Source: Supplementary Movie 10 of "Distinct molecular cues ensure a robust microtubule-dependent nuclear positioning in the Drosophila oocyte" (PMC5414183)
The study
The authors film living, dissected Drosophila egg chambers cultured in a micro chamber to study how the oocyte nucleus changes position during stages 6 to 7 of oogenesis, and use laser ablation, drugs and genetics to test which forces and molecules are involved.

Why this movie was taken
It is part of the basic 3D description of nuclear behaviour; no knockdown, drug or ablation is stated for it. Fs(2)Ket-GFP (green), a tagged beta-importin, marks the nuclear envelope. PH-PLCdelta1-RFP (red), a PIP2-binding domain, marks the plasma membrane. Single panel. In this assay, spinning-disc stacks of about 40 optical sections were typically taken every 15 min for up to 10 h; the interval and the type of view (projection or section) are not stated for this file, and some file frames are repeated. The printed clock runs from 0.00 to 4.75 hrs. Scale bar 10 µm. No axis labels are printed.

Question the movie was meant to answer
Does the oocyte nucleus change position over time, and if so, what path does it take relative to the oocyte plasma membrane?

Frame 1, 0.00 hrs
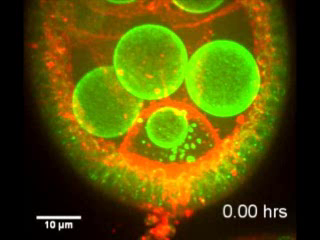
This is the posterior end of a Drosophila egg chamber, where the oocyte sits behind its sister nurse cells and a follicle epithelium encloses them all. The nurse cells are polyploid and supply the oocyte through ring canals; three of their nuclei, about 16 µm across, crowd its anterior side, while the oocyte nucleus is only about 9 µm. Ketel-GFP, a nuclear import receptor, outlines each envelope, and the PIP2 probe outlines the oocyte membrane.

From other work, microtubules reorganise around stages 6 to 7 after a signal from the posterior follicle cells, and the nucleus moves to an anterior cortical corner. There, Gurken made near the nucleus signals to the overlying follicle cells and specifies dorsal fate. The movie asks whether and by what route this nucleus travels in an unperturbed oocyte.

At the start, the nucleus lies close beneath the anterior membrane, somewhat to one side of the midline and not in a corner. The overlap of the two markers there could mean contact or simply projection. Most of the cytoplasm lies behind and beside it, where Ketel-positive bodies cluster, mainly toward the posterior and one flank. They are probably annulate lamellae, cytoplasmic stores of nuclear-pore material. A single frame cannot show whether the nucleus is already migrating.

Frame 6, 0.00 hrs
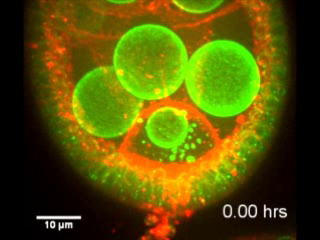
The egg chamber has not moved on in time: the clock still reads 0.00 hrs, and the oocyte nucleus, the Ketel-positive bodies behind it and the three nurse-cell nuclei all keep exactly the same positions and shapes. This is the first time point shown again, so the stillness says nothing about whether the nucleus is anchored, drifting or already being pushed. Even the small cytoplasmic bodies, which would be expected to shuffle in living ooplasm over minutes, are unchanged, as a repeated image would predict.

The starting reference therefore stands: the nucleus lies just beneath the anterior membrane, off the midline, with most of the ooplasm and most of the Ketel-positive bodies posterior to it or toward one flank. Any migration has to be judged against the oocyte membrane from this position once the clock advances.

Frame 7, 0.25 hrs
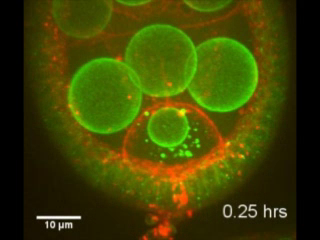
The oocyte nucleus holds its place over the first quarter hour: it stays round, off the midline and close beneath the anterior membrane, with no clear net displacement relative to the cell outline. It may be paused, held at the cortex, or moving too slowly to detect over this interval; movement in depth would also be missed.

The surroundings are less still. The middle nurse-cell nucleus sits about 2 µm further sideways, its outline now overlapping its neighbour's. These nuclei lie in separate cells, so the overlap implies a view through some depth, and a small tilt or refocus could explain part of the shift. The Ketel-positive bodies have rearranged, many now gathered just behind the nucleus, which suggests mobile ooplasm, probably stirred by motor-driven transport or flow. One spot carrying both markers persists at the nucleus's anterior shoulder, but its identity is unknown. The thinner, dimmer outlines probably reflect imaging rather than loss of Ketel or PIP2.

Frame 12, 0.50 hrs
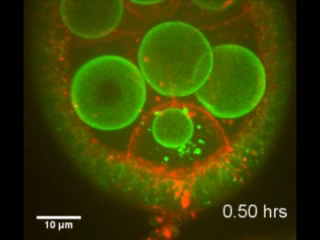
The oocyte nucleus is still not migrating within its cell. It moves about 1 µm sideways, but the oocyte membrane and the posterior follicle-cell region move by a similar amount, so the nucleus keeps nearly the same gap to the anterior membrane and same distance from the lateral corners. It also stays round, with no dent that would suggest a local push.

The middle nurse-cell nucleus moves further, about 3 µm, separating from one neighbour and overlapping the other more. Nuclei at different depths shifting unequally would fit a slight turn of the whole chamber. Egg chambers are known to rotate within their basement membrane at these stages, but drift in culture or nuclear movement inside the nurse cells could also explain it.

The Ketel-positive bodies now cluster more tightly at the nucleus's posterior flank, probably through continued transport or flow. At its anterior shoulder, the spot I described as carrying both markers now resolves into adjacent Ketel and PIP2 structures, so it was probably not one object.

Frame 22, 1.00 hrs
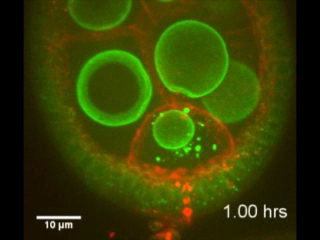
The oocyte nucleus still does not migrate within its cell: it shifts less than 0.5 µm overall and remains round and close to the anterior membrane, while the nurse-cell nuclei rearrange around it. The middle one travels about 3.5 µm sideways over both quarter hours, moving against the oocyte's own drift in the first. One neighbour loses its sharp rim, as if only a cap of it remains in the imaged depth, and the opposite one opens into a broad ring with a dark core, so it too has changed depth. Together this strengthens the idea of a roll about the chamber's long axis, which would barely displace a nucleus near that axis.

The middle nucleus also gains a dent facing the oocyte's anterior tip, and the ringed one flattens along its cell border. These envelopes probably deform against nearby membrane, or a ring canal, in crowded cells. Within the oocyte, the Ketel-positive cluster loosens, with one body now well out toward the flank, so the ooplasm stays mobile without carrying the nucleus along.

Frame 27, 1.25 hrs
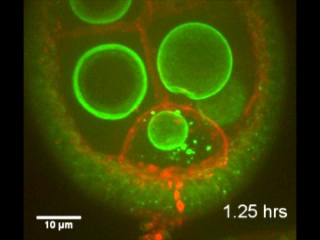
The oocyte nucleus is carried along with its cell instead of migrating through it. It shifts about 1.3 µm sideways, but both oocyte corners, the anterior membrane tip and the posterior follicle-side spots go the same way by 1.4 to 1.7 µm, so its place beneath the anterior membrane is essentially unchanged.

The nurse-cell nuclei still fit a slow roll, or a tilt, of the chamber. The ringed nucleus narrows to a thin rim, as expected if the imaged depth now cuts nearer its equator, and its flattened side looks rounder there. The nucleus on the opposite side fades and shrinks as it leaves that depth. The middle one moves less than 1 µm, against the oocyte's drift, and keeps its dent, so something nearby probably holds that envelope inward.

Ketel-positive bodies stay concentrated posterolaterally, with one now touching the nucleus. The outlying body travels with the cell, while the isolated one on the other flank is gone, perhaps in depth.

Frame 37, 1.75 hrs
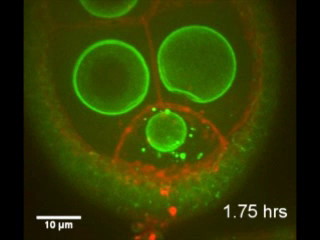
The oocyte nucleus still has not set off for a corner. It moves only about 0.5 µm and keeps its narrow gap under the anterior membrane. The membrane tip and the nearer lateral corner shift 1.3 to 1.5 µm past it while the far corner hardly moves, so the imaged profile of the oocyte widens and the nucleus ends fractionally closer to the midline. A changing cut through the oocyte probably explains this better than nuclear migration, since the faded nurse-cell nucleus has now vanished.

The Ketel spot on the nucleus slides from its anterior shoulder to its anterior pole, mostly by 1.50 hrs. The nucleus may be turning in place, or the spot moving along its surface, but a chamber roll could mimic either. The posterolateral bodies join the envelope at 1.50 hrs, then largely separate, so any attachment looks brief.

The middle nurse nucleus's dent broadens, and its neighbour gains a crease facing the oocyte, so crowding or a nearby structure probably deforms both envelopes.

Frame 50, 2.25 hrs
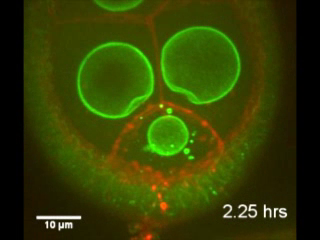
The oocyte nucleus, until now tucked beneath the anterior membrane, has drawn back from it. The gap widens by roughly 1 µm, mostly by 2.00 hrs, and the nucleus stays round. A Ketel body that sat on its anterior pole is now free, held between nucleus and membrane. This could be the first shift within the cell, but it is small, and a changing cut through the oocyte could contribute. Both lateral corners move the opposite way to the nucleus and anterior tip, so the outline is tilting and no heading toward a corner is established.

The separated body weakens my suggestion that it marked the nucleus turning; it was probably a cytoplasmic body resting there. Posterior Ketel bodies meet the envelope at 2.00 hrs, and a diffuse tuft lies on one posterolateral side by 2.25 hrs, perhaps gathered by microtubule transport, though microtubules are unlabelled.

One nurse nucleus's crease deepens into a fold facing the oocyte. Its neighbour's dent appears doubled, then reopens, suggesting a view through some depth. Crowding or a nearby structure remains a plausible cause of both.

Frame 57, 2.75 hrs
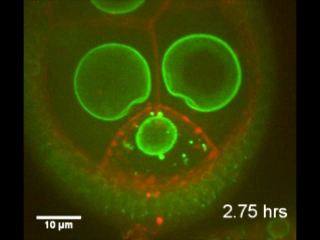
The oocyte nucleus is still wandering near the middle of the anterior membrane, and most of its visible travel is drift of its cell. It moves about 2.5 µm toward one flank, but both lateral corners go 1.8 to 2.3 µm the same way and the membrane tip about 0.7 µm, leaving roughly 1 µm of sideways movement within the cell. The oocyte outline also slips posteriorly after 2.50 hrs while the nucleus does not, so the anterior gap narrows to about 2 µm and part of the earlier retreat is undone. A small shift out and back fits the oscillation reported before migration in other work (PMC10814754), though a changing cut through the oocyte could mimic it. No corner has been approached.

The anterior Ketel body is again against the nuclear pole, and a posterior body stays at the envelope from 2.50 hrs. The diffuse tuft separates from the nucleus and moves ahead of it toward the same flank, while other bodies spread toward the far flank, so they do not move as one mass with it. The envelope looks slightly uneven by 2.75 hrs; local cytoskeletal forces are possible, but none is visible.

Both nurse nuclei keep dents facing the oocyte tip, favouring a lasting local constraint.

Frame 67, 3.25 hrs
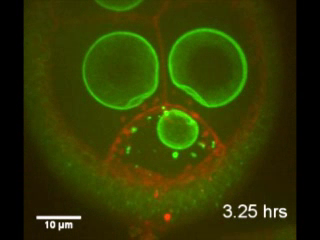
The oocyte nucleus has reversed its sideways drift and is now clearly migrating within its cell, closing on the anterior membrane and sliding beneath it toward the opposite lateral corner. It moves nearly 5 µm sideways, whereas the membrane tip, corners and posterior follicle-side spot shift only 1 to 2 µm, leaving a true displacement of roughly 3 µm. About 2 µm of that comes by 3.00 hrs, when the cell outline barely moves. The anterior gap shrinks from about 2 µm to under 1 µm, so the nucleus seems to reach the membrane as it sets off, still about 6 µm from the corner. In other work most nuclei likewise meet a membrane and then slide along it (PMC10814754).

A notch appears in the leading anterior shoulder by 3.00 hrs and becomes a thickened, folded rim by 3.25 hrs. Contact with the cortex could deform it, or a local cytoskeletal force; neither is labelled. The anterior Ketel body at the membrane tip keeps its place as the nucleus slides past. The posterior body travels with the nucleus to 3.00 hrs, probably attached, then is left behind, so wholesale flow of ooplasm is an unlikely carrier. Pushing from behind and pulling from ahead both remain possible.

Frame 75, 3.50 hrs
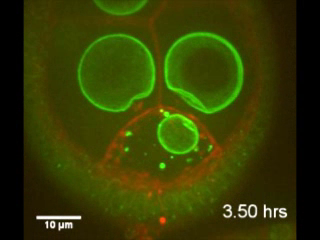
The oocyte nucleus keeps advancing toward the same lateral corner, more slowly than during its earlier jump. It holds its sideways position while the membrane tip, both corners and the posterior follicle-side spot all slip about 1 µm the other way; it also shifts about 1 µm posteriorly, slightly more than they do. The net movement is just over 1 µm, following the sloping anterior membrane and leaving about 5 to 6 µm to the corner.

The rim on its leading anterior shoulder now resolves into a double-edged infolding facing the nearby membrane, from which the nucleus is separated by well under 1 µm. Contact or drag there could fold the envelope; a local cytoskeletal push is also possible, but the force-bearing structure is unlabelled.

The large posterior Ketel body, if it is the same one, travels almost 3 µm away from the nucleus within the cell, again arguing against bulk flow. The anterior body now keeps pace beside the nucleus, so its earlier independence was not lasting. Both nurse nuclei retain their dents.

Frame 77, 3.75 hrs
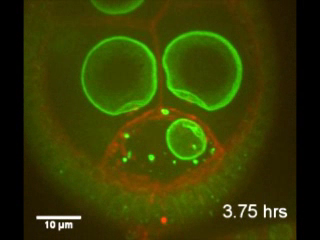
The oocyte nucleus is again moving faster toward the same lateral corner, still following the slope of the anterior membrane. It shifts about 2 µm while the membrane tip moves less than 1 µm and the nearer corner about 1 µm, so roughly 1.5 µm is true migration, leaving about 4 µm to the corner. Movement in steps, not a steady glide, could mean intermittent force or changing resistance.

The infolding on the leading anterior side grows longer and more wrinkled while the trailing edge stays smooth. A local push there would oppose the advance, so drag against the cortex or slack envelope is also plausible; the fold need not mark the driving force.

The anterior Ketel body stays at the membrane tip as the nucleus leaves it, so its earlier pairing was brief, while the large posterior body moves about 3 µm toward the opposite flank. Both again argue against bulk flow. A Ketel spot inside the nuclear outline probably lies above or below the nucleus.

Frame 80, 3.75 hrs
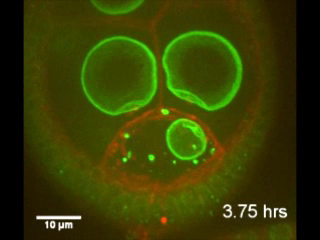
The oocyte nucleus has not paused here, because no new time has been recorded: the clock still reads 3.75 hrs, and the nucleus, its wrinkled anterior infolding, every Ketel-positive body and both dented nurse-cell nuclei are unchanged. Even the small bodies, which have shifted at each new time point so far, hold exactly the same places, as expected when the same time point is shown again.

This stillness therefore cannot be counted as one of the slow phases of the stepwise migration, nor as evidence that the nucleus has anchored at the cortex. It remains beneath the sloping anterior membrane, about 4 µm short of the lateral corner, with a few Ketel-positive bodies in the narrow wedge of ooplasm ahead of it. Whether it closes that gap, and whether the infolding persists as it does, must wait for the next time point.

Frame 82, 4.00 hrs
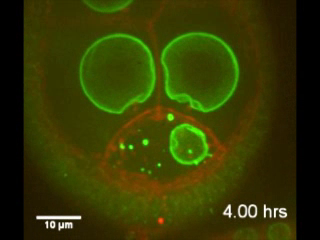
The oocyte nucleus keeps sliding along the sloping anterior membrane. It shifts about 1.4 µm, mostly posteriorly, while the membrane tip and posterior follicle-side spot drift about 0.7 µm sideways, away from the corner it is approaching. That corner barely moves and now lies about 3 µm ahead, so this step of roughly 1.5 µm keeps up the recent pace but is not arrival.

The envelope has become angular. The leading anterior fold is shorter and thicker, and a small double-edged pocket appears on the previously smooth trailing side. That pocket is where a push from behind would act, and microtubules are reported to push this nucleus in other work (PMC10814754), but a slack envelope could also buckle there. A short Ketel-positive spur now projects toward the corner, either an attached body or a pulled-out bit of envelope, so pulling is not excluded.

The anterior Ketel body leaves the membrane tip and follows the nucleus by about 2 µm, so its coupling is intermittent. Faint PIP2 signal lies in both nurse-nuclear dents, which supports a nearby membrane as their cause.

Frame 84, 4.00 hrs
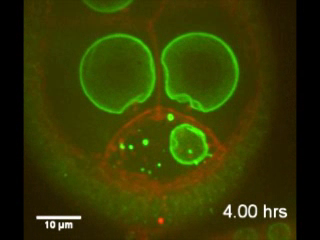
The oocyte nucleus shows no further migration because no biological time has passed: the clock still reads 4.00 hrs, and the angular envelope, its trailing-side pocket, the spur toward the corner and even the smallest Ketel-positive bodies are all exactly where they were. This is the same time point repeated, so the stillness is neither a pause in the stepwise movement nor a sign of anchoring at the cortex.

It also cannot show whether the trailing pocket and the spur last. A dent kept up by a sustained push from behind should persist or return on that side as the nucleus advances, whereas a chance buckle in slack envelope would more likely shift or smooth out. For now the nucleus remains beneath the sloping anterior membrane, about 3 µm short of the lateral corner.

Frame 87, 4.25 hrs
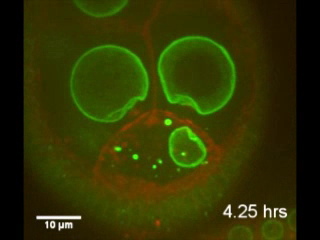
The oocyte nucleus gains only a little on the corner this quarter hour, and much of its apparent motion is drift of the whole chamber. The membrane tip, nearer corner and posterior follicle-side spot all slip roughly 0.7 to 1 µm away from that corner while the nucleus barely follows, a net advance of about 0.5 µm that still leaves close to 3 µm ahead.

The nucleus has become pear-shaped, flattened and deeply infolded where it faces the anterior membrane, while its trailing side is smooth again. Its imaged profile also shrinks by about 6 per cent, which the nurse nuclei do not match; folding or a change of depth could explain that. The pocket did not last, so it is better read as a transient buckle or brief push than a sustained one; pushing spread over a wider area would still leave a smooth envelope. The spur toward the corner is gone and a Ketel dot lies beside the rim, so it was probably an attached body, weakening the hint of pulling.

One nurse nucleus moves nearly 3 µm, more than its neighbour, and its dent opens into a long double-edged fold, again suggesting crowding or a tilting chamber.

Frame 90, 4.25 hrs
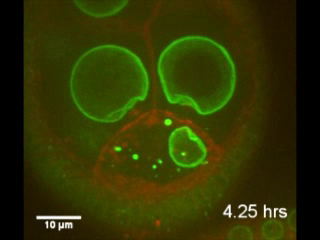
The oocyte nucleus gains no ground here because the clock still reads 4.25 hrs and the same time point is shown again. The pear-shaped envelope, its infolding toward the anterior membrane, the folded nurse-cell nuclei and even the smallest Ketel-positive bodies are all unchanged. This stillness therefore says nothing about whether the small last step marks the nucleus slowing as it nears the corner, or just another slow phase of its stepwise migration.

The position to judge from is a nucleus lying along the sloping anterior membrane, about 3 µm short of the lateral corner, with most of the ooplasm and the larger Ketel-positive bodies now on its trailing side. If the infolding comes from contact or drag along that membrane, it should stay on the membrane-facing side as the nucleus advances; if the envelope is merely slack, the fold could appear elsewhere.

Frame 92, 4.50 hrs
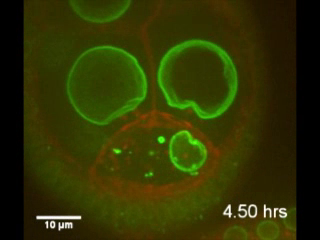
The oocyte nucleus gains nothing toward the corner laterally in this interval. It shifts nearly 1 µm posteriorly while the membrane tip and nearer corner move less than 0.5 µm, leaving it about 3 µm short. A nurse nucleus moves back by a similar amount and its rim broadens around a dark core, so a tilt or depth change could account for part of this.

The nuclear infolding sharpens into a deep notch, still facing the anterior membrane. That persistence favours a cause on the membrane side, such as drag or a local cytoskeletal force, over random buckling. The trailing side has no renewed dent, so there is still no direct sign of a focused push from behind.

The anterior Ketel body, if it is the same one, leaves the membrane and travels about 4 µm to the nucleus's trailing side, while a pair of posterior bodies moves away from the nucleus. Cytoplasmic transport therefore continues independently of the nearly stalled nucleus.

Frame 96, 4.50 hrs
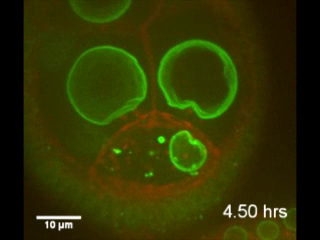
The oocyte nucleus neither advances nor settles here, because the clock still reads 4.50 hrs and the same time point is shown again. The deep notch facing the anterior membrane, the folded nurse-cell envelopes and even the faintest Ketel-positive bodies in the ooplasm are all unchanged. The near-stall I described therefore rests on a single quarter-hour step, and this repeat adds no evidence that the nucleus has anchored.

The nucleus remains about 3 µm short of the lateral corner. If the cortex is now holding it, it should keep its place relative to the corner at the next time point, even if the chamber drifts; if this is only another slow phase, it should step forward again. The notch is a weaker guide, since drag, a local cytoskeletal force and slack envelope could each leave it in place for a while.

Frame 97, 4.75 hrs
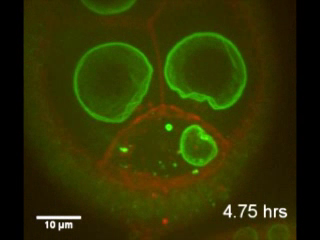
The oocyte nucleus is now riding with its cell instead of advancing. It shifts nearly 3 µm, but the membrane tip, both corners and posterior membrane move similarly, leaving it still about 3 µm short of the lateral corner. Keeping its place while the chamber drifts fits cortical holding, but a few slow intervals cannot exclude another pause.

The notch stays on the membrane-facing side, shallower and with a thickened rim, still favouring drag or local force there; the trailing envelope remains smooth. The anterior Ketel body moves about 1.5 µm toward the membrane tip and a posterior one separates from the envelope, so cytoplasmic transport continues. Both nurse nuclei wrinkle more widely on their oocyte-facing sides, supporting a lasting local constraint.

The record ends with the nucleus clearly asymmetric. After 2.75 hrs it travelled about 8 to 9 µm within its cell along the anterior membrane, in steps of 1 to 2 µm per quarter hour until 4.00 hrs and under 1 µm afterwards. Pushing by microtubules, reported in other work (PMC10814754), remains compatible but was not seen here.

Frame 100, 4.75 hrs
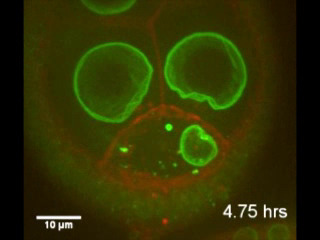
The oocyte nucleus does not move here because the clock still reads 4.75 hrs and the last time point is shown again: the notched envelope, the wrinkled nurse-cell nuclei and even the faintest Ketel-positive bodies are unchanged. This repeat cannot show whether the nucleus has anchored or is only between steps, so its keeping place while the chamber drifted remains the sole hint of cortical holding.

The record therefore answers the path question better than the arrival question. The nucleus moved from beneath the anterior membrane near the midline, along that membrane, to an asymmetric position still about 3 µm short of the lateral corner as seen in this view. What moved it stays open: the membrane-facing notch outlasted the brief trailing pocket, but neither microtubules nor motors are labelled, and a fold alone cannot separate pushing, pulling and drag.

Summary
The Drosophila oocyte repositions its nucleus inside its own cell while its sister nurse cells, which supply it, stay crowded against its anterior side. From other work, a signal from the posterior follicle cells sets off migration around stages 6 to 7, and the nucleus reaches an anterior corner from which Gurken signalling specifies dorsal fate (PMC10814754). Here Ketel-GFP outlines the nuclear envelopes and the PIP2 probe the oocyte membrane. From 0.00 to about 1.75 hrs the round nucleus stayed beneath the anterior membrane, close to the midline, mostly riding with its cell. By 2.25 hrs it drew back about 1 µm, and by 2.75 hrs it had shifted slightly toward one flank and partly returned. It then reversed, met the anterior membrane and slid along it toward the opposite corner, 1 to 2 µm per quarter hour until 4.00 hrs. Its leading, membrane-facing side folded from about 3.00 hrs. From 4.00 to 4.75 hrs it slowed, ending notched, asymmetric and about 3 µm short. Ketel-positive bodies moved independently, so bulk cytoplasmic flow is an unlikely carrier. Microtubules and motors were unlabelled, so the driving force remains unknown.

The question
Yes, the oocyte nucleus changes position, and the movie shows this clearly. Its path runs from beneath the anterior tip (0.00 and 1.25 hrs), through a small withdrawal (2.25 hrs), back to the membrane (3.25 hrs), and along the anterior membrane (3.50 hrs) to near one lateral corner (4.25 and 4.75 hrs). With drift removed, it travelled about 8 to 9 µm after 2.75 hrs and came 7 to 8 µm nearer that corner. Against the first frame the gain is only 5 to 6 µm, because the imaged oocyte outline widened from about 21 to 29 µm. This matches the anterior-membrane route among the three described in other work; other recordings of the study show the lateral-membrane route and a direct crossing. Movement in depth and final anchoring are unresolved, and this movie alone cannot show how common its route is.

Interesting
First, the oocyte nucleus folds persistently on its membrane-facing side, whereas a trailing dent appeared only briefly at 4.00 hrs. Drag, local cytoskeletal force or slack envelope could explain this. Its imaged profile also shrinks by about a tenth from 3.75 to 4.75 hrs, perhaps from the folding or a depth change. Another recording of the study instead shows a lasting posterior indentation with a later anterior one, and its legend says the deformation is not aligned with displacement, so a fold is a poor guide to force. I am confident of the fold, not its cause. Faster 3D imaging with labelled microtubules and local ablation beside the fold would test it.

Second, both nurse-cell nuclei wrinkle increasingly on their oocyte-facing sides. Crowding or ring canals could indent them, but the oocyte nucleus folds too, and nurse and oocyte nuclei also wrinkle late in the recordings of the other two routes. A general envelope slackening from culture, light exposure or stage is therefore at least as likely, although the nurse nuclei here do not shrink. I am moderately sure the wrinkling increases, given depth changes. Freshly fixed chambers, ring-canal labelling and low-light controls would help.

Third, the Ketel-positive bodies look fewer and more dispersed by the end, roughly ten resolved early and seven late, but their total imaged area does not fall. If they are annulate lamellae, which feed the envelope in fly embryos (PMC4967450), this fits clustering or fusion better than consumption. I have low confidence, because depth and signal changed. Nucleoporin co-labelling, photoconversion and complete 3D counts would test this.

